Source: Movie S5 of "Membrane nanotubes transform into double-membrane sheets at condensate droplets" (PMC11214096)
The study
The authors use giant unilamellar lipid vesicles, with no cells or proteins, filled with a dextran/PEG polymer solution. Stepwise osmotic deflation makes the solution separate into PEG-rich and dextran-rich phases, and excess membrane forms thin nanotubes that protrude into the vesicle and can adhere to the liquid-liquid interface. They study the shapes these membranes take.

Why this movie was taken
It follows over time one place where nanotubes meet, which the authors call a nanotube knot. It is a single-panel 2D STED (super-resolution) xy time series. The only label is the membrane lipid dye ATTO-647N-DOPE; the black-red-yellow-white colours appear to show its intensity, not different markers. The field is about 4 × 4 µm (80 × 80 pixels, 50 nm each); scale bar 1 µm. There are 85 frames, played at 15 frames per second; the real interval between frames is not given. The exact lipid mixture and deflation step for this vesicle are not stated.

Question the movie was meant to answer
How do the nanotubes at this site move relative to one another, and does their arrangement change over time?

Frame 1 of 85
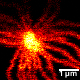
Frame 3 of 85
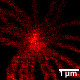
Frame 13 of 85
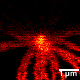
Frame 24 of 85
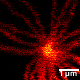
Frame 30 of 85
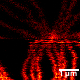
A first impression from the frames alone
The knot lasts through the movie while contacts along its arms last only a few frames. Seen: one dense meeting point is recognisable from frame 1 to 85, through scan breaks at frames 30 and 36 and a focus loss at 52-54. Contacts between arms open and close within one to a few frames (39-47, 61-63, 80-85). Inference: if the core were held only by the loose side-by-side contacts seen along the arms, it should loosen on a similar time scale. Something else probably holds it, such as membrane junctions, entanglement, or stacked tubes trapped by adhesion. The core is too dense to trace single tubes, so this remains open.

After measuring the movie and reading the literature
Nanotube knot holds while its arms move freely
In one recording, a star-shaped meeting point of lipid nanotubes keeps its shape while its arms rearrange within a few frames; the paper already reports such lasting knots and blames tangling, though one loop in a companion movie shrinks as if tube could slip through its knot.

What cannot be tested comes first: arms move about one spacing per frame, so single contacts cannot be followed, and nothing in these movies shows directly what holds the core.

In this protein-free vesicle many lipid nanotubes meet at one bright spot. The first reader noted that the spot lasts while contacts between arms come and go, and inferred that something other than side-by-side contact holds it.

The first half is mostly right. In S5 the core is present in all 77 usable frames. Its angular pattern is equally similar one or forty frames apart, and its axis does not turn. Part of the pattern is shared with a second knot and so may be optical, but rotating the core by 45 degrees destroys most of the match. The arms' angular fluctuations lose memory over one to three frames, and arms merge and part, although some gaps between arms last. A lasting knot is seen in 3 of 3 xy movies; arm decay is this fast in only 1 of 2 measured, being slower in S6.

The inference is weaker. Many short-lived contacts together can outlast any one, so persistence does not rule adhesion out. I tested what the core contains. If arms converge and cross, fluorescence summed around a ring should not change with distance from the centre. In S5 it is flat within about 5% from 1.3 to 0.3 um; simulated crossing tubes are similar, while coiled extra membrane or merging arms are not. Against this, single sectors deviate by up to 25%, and S6 falls to 0.80 near the centre, as for off-centre crossings.

Movie S7 bears on a different knot. Its innermost loop shrinks about fourfold in area while the outer turns stay. Zipping, tilt and loss of focus were tested: the neck does not lengthen, both axes halve and the rim does not dim. Sliding of tube through the knot is a natural reading, but it is not seen directly, and it is one loop in one movie.

The paper says knots act as one integrated structure, could not disassociate, and keep their shape while nanotubes fluctuate; it names entanglement and draws it in Fig. 5D. The finding is therefore the authors' own. What I did not find there is the numbers and the shrinking loop, nor sliding in the literature searched. I favour entanglement plus interface adhesion at about 0.6, with collective adhesion the main rival. Bleaching one strand beside an S7-type knot would test sliding.

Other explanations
(1) Collective adhesion without topology: many weak contacts can hold a core far longer than any one pair, which breaks the first reader's inference that a contact-held core 'should loosen on a similar time scale'. Arm approaches may be mere collisions. Not excluded; about 0.25.
(2) Fused multi-way junction. FOR: static core; tube branching is reported in this system. AGAINST: a shrinking loop in S7, but that is a different knot and a junction can migrate. Ring intensity cannot separate a node under about 0.3 um from crossings. About 0.1.
(3) Trapped sheet, bud or coiled membrane in the core. AGAINST: no intensity excess, disc r<10 px at 0.74-0.83 of the straight-arm expectation in S5, 0.62 in S6; out-of-focus loss could hide some. About 0.04.
(4) Projection only. AGAINST: core drifts as a unit with its arms. About 0.01.

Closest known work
Nearest: PMC11214096 (opened, source): same movie, claim and proposed cause; what is left as new is numbers, and the shrinking S7 loop. PMC6465328 (opened by keyword): same vesicle system, tubes crowd at the interface with short-range order; no knots in the passages returned. PMC6314542 (opened by keyword): dynamic clustered ER tubules in cells, not protein-free asters. PMC3211838 (title and opening only): mechanics of nanotube-vesicle junctions, not tangles. Nothing found on sliding through protein-free nanotube knots; search covers open PMC titles and abstracts only.

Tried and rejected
Unfiltered texture correlation (0.84 core, 0.55-0.64 arms): inflated by the bright-bottom gradient, replaced by angular high-pass with time mean removed. Automatic core peak of a check: replaced where it hit the scale bar. S7 strand count from the brightest node: node finder jumped, replaced by the enclosed loop. Following single arm contacts: given up. Brightness changes at frames 12-13 and 54-55: not read as biology. Extra membrane in the core: tested, not supported. Zipping, tilt and focus as causes of the S7 loop change: tested, not supported.

